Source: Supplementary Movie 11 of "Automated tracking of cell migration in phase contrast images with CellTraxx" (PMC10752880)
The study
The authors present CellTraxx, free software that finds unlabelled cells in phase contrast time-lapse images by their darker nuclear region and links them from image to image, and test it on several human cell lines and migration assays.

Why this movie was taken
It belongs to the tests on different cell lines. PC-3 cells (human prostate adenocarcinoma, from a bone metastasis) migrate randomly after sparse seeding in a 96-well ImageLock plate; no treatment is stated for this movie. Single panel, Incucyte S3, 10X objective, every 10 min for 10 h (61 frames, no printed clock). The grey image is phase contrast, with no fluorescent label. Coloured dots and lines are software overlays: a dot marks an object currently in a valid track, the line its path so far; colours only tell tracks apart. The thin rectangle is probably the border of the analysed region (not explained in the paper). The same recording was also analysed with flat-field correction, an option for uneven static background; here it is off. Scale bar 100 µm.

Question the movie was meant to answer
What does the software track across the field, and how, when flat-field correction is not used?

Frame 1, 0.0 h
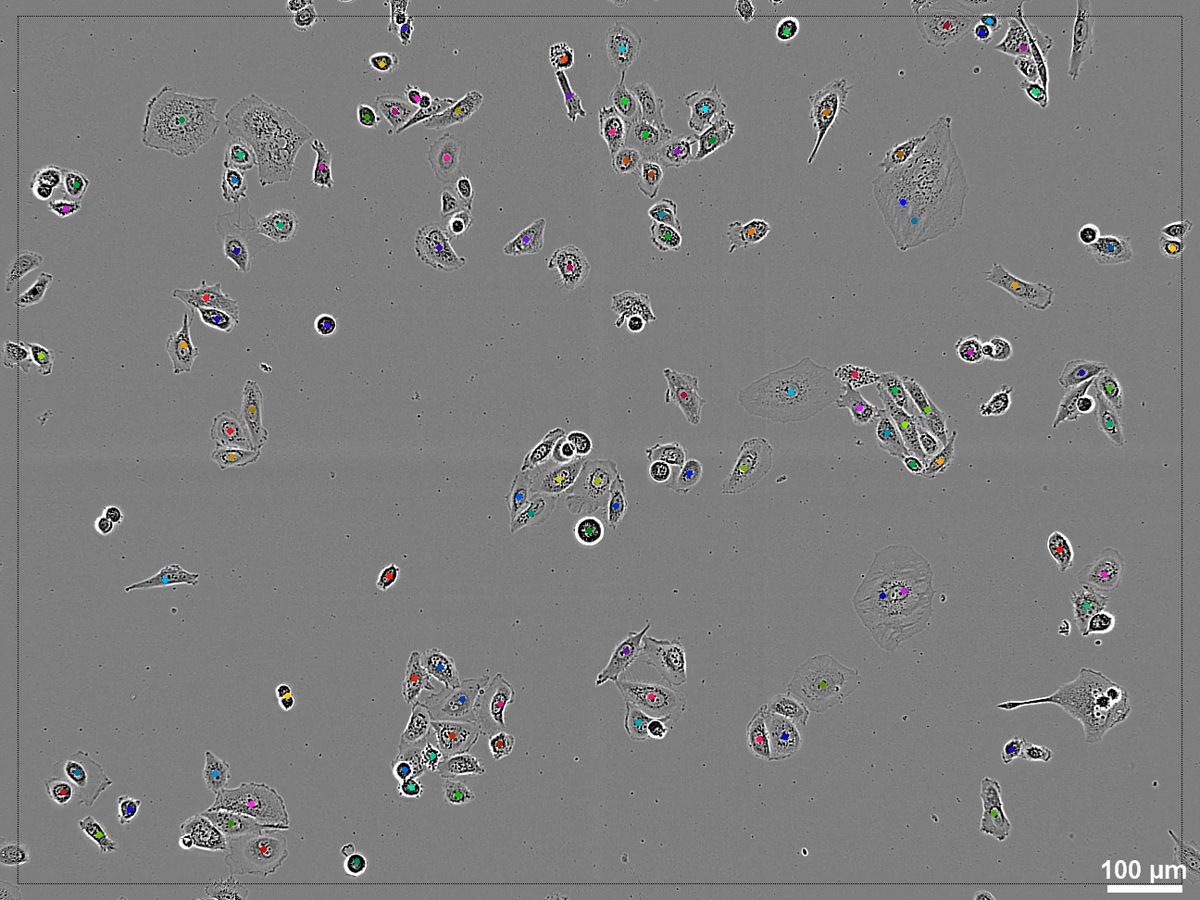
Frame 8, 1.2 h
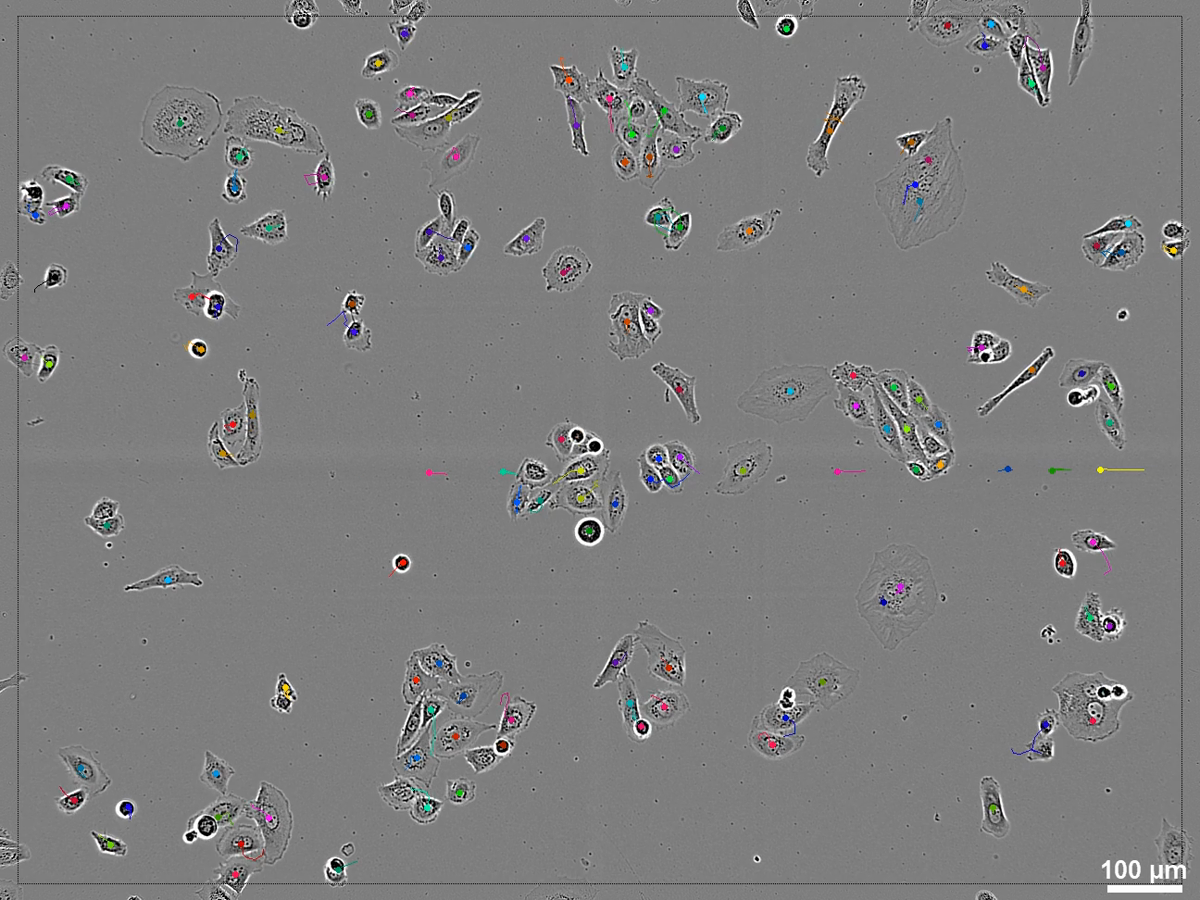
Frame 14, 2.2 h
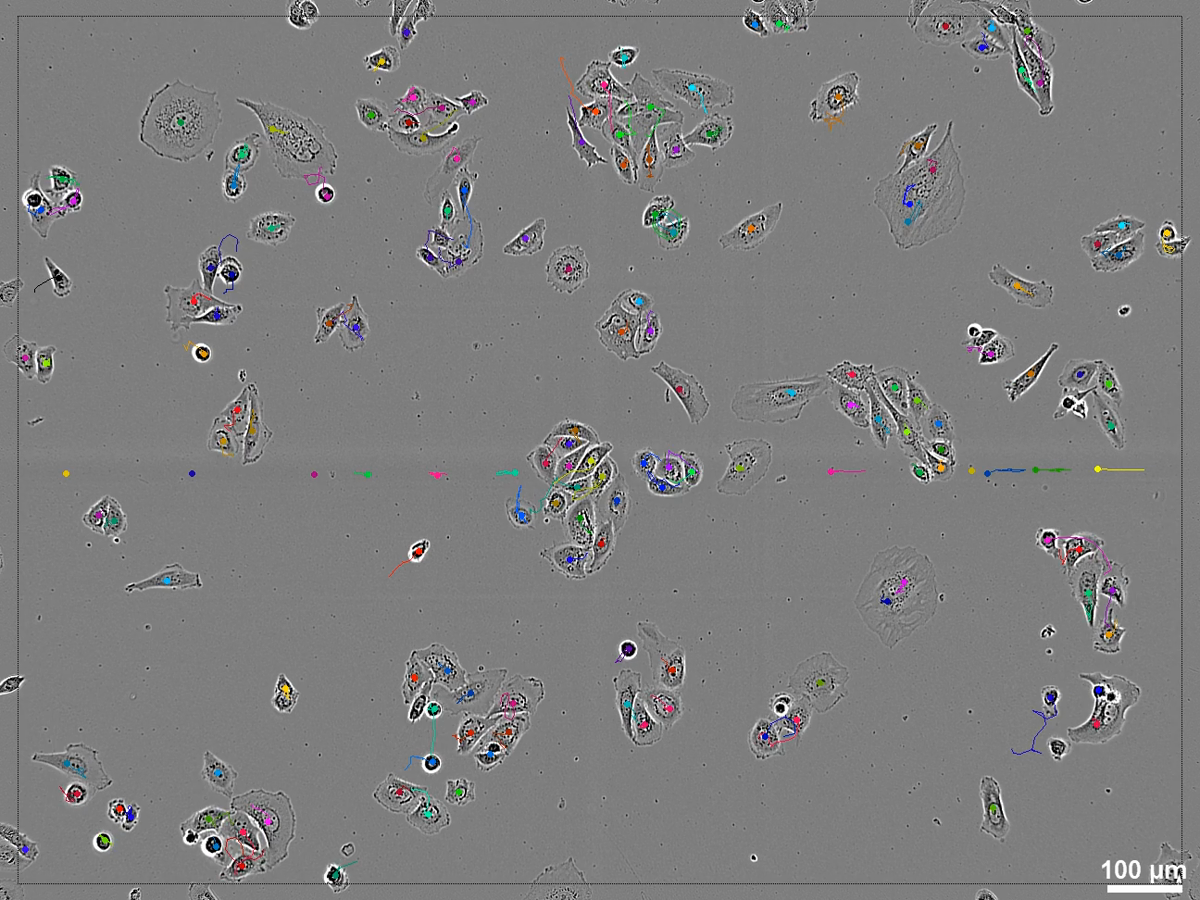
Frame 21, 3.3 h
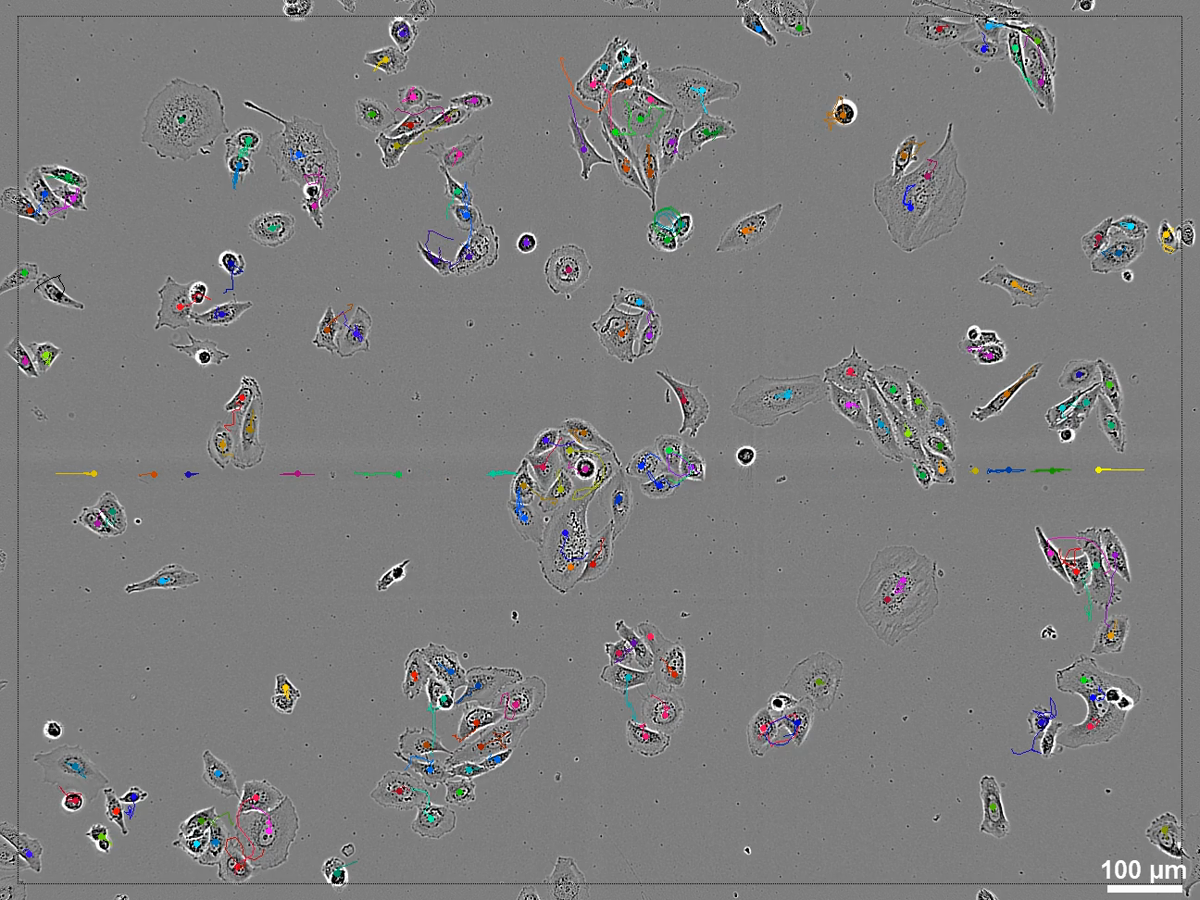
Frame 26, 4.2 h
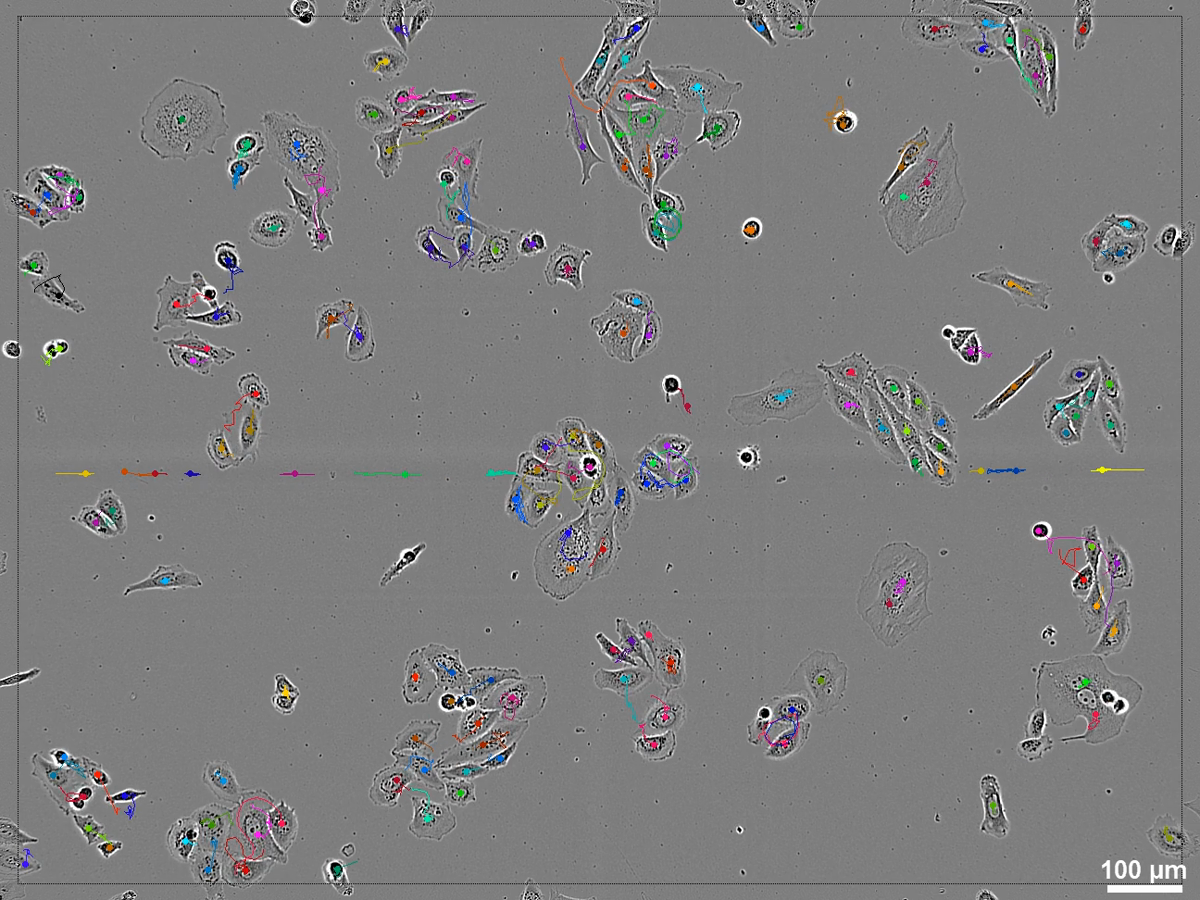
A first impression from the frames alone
Circling continues around an almost fixed centre after one partner leaves. Seen: the tracks overlay as a narrow ring roughly 40 µm across whose centre hardly moves. Earlier notes put the partner's departure by 5.3 h, about five turns in all, and slowing from about 1.5 to 2.2 h per turn. Inference: persistent curved polarity explains turning, but the loop centre of a free chiral crawler should wander. A pinned centre suggests an extra cue, such as a matrix or membrane trail the cell laid down itself, an adhesive anchor, contact with the group tip, or a nucleus orbiting inside a cell that turns in place. I do not know of this described for PC-3.

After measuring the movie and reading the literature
Cell keeps circling one spot after partner leaves
In one recording, two touching prostate cancer cells circled a nearly fixed point, and when one left after about five hours the other traced almost the same 40 µm ring for two more laps, brushing the tip of a neighbouring cell group on each lap.

First the limits: this is one cell in one recording, and the tests of cause (matrix label, removing the group, a second cell on the ring) cannot be run on the movie.

Two touching PC-3 cells below a cell group turn around each other like a yin-yang pair. At about 5 h one is drawn up into the group. The other keeps going round.

Followed in Movies 11 and 10, two analyses of the same images, its positions agree. It makes 5.1 turns in 10 h without one backward step, on a ring of radius 20.8 µm. Successive turns take 1.52, 1.79, 1.99, 2.20 and 2.22 h. The mean centre before and after departure differs by less than 1 µm; radius grows from 19.4 to 22.2 µm and speed falls from 69 to 62 µm/h. The field does not drift. Clean outlines in the two solo laps pass through nearly the same places, so the whole body moves.

Two measurements narrow the title. The cell is not steadily alone: its outline is separate from the group in only 11 of 29 later frames, though it turns on through those gaps. And the centre is looser once solo: the last two turn centres lie about 5.4 µm apart, against under 1 µm between earlier turns.

Does the centre need an extra cue? Shuffling the cell's own steps and turns gives a solo centre spread of 9-11 µm against 3-4 µm observed, p about 0.015. With two laps, in the best ring of 1,280 tracks, that is a hint only. I infer that bent polarity inherited from pair rotation drives the turning; group contact, adhesions or a trail may help to centre it, but the movie cannot choose, and free curved crawling remains possible.

How unusual is it? By a strict criterion, 1 of 159 tracks here and 0 of 1,121 in Movies 15, 16, 8 and 6 make about two clean turns in 29 frames. A looser criterion finds more winders in Movies 16 and 6 as well. Rotating pairs recur: one in the same field with opposite sense, one under HGF.

The paper shows this very cell in Figure 4e, ring included, as a tracking example; passages found do not remark on the circling. Footprint-guided migration and free colony rotation are known. What is left is one tidy case of a pair's orbit outliving the pair.

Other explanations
1) Repeated contact with the group tip re-centres the path. For: outline merged in 18 of 29 frames, once per lap; track bulges there at f36-41. Against: turning continues through clear gaps (f42-46, 55-58), and the slow quadrants are symmetric. About 0.25.
2) Self-laid matrix or membrane trail. For: two solo laps overlap within about 7 µm and the cell returns to the ring after the bulge; footprints are shown for MDCK and Caco2 (PMC8257581). Against: no label, no visible residue, no cell seen to follow the ring, lap centres 5.4 µm apart. About 0.15.
3) Adhesive anchor or pivot at the inner edge. For: concave bright inner edge faces the centre. Against: no fixed attachment visible in the ring centre in clear frames. About 0.1.
4) Free curved crawling, no external cue. Shuffle p about 0.015 before selection disfavours it only weakly. About 0.5.
5) Nucleus orbiting in a stationary cell: excluded, the outline centroid translocates.
6) Hidden partner on the ring throughout: not seen; open ground around a single outline at f42-46.
7) Tracking error, drift: excluded; two analyses agree, debris static, cell bodies match.

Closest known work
Nearest opened: PMC8257581: MDCK and Caco2 cells lay fibronectin/laminin footprints that attract them back; oscillation on 1D lines, compact subdiffusive paths in 2D. Same: revisiting own ground. Differs: passages read describe no ring, no pair origin, no PC-3.
PMC9943890 (opened): persistent rotation of free T84 colonies, either sense. Same: rotation without imposed confinement. Differs: many cells, nothing on a cell left alone.
PMC4886529 (not opened; abstract): single cells on printed ring lanes; there the ring is imposed.
From memory, not found by search or tested: a footprint model (Perez Ipiña and colleagues) predicting circular motion in 2D; if right, the closest theory.
A PC-3 search returned nothing on circling.
Left as new: one example of a pair's orbit outliving the pair on an unpatterned plate, itself already drawn in Figure 4e.

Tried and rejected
First outline segmentation merged the cell with the group in most frames and was replaced; even the second gives a clean outline in only 11 of the 29 frames f33-61, so radius and centre come from the dots. The loose ring census gave winders of 2 turns or more in other movies too (Movie 16: 2.33, -2.03, -2.01; Movie 6: -2.10; Movie 11: -2.57 and 2.36 besides this cell); it admits irregular, slow or brief paths and was tightened after seeing it, so rarity depends on the chosen criterion. A stall at the group tip was not specific. Fixed handedness is not supported: the second pair in this field turns the other way. No visible trail could be tested without a label.

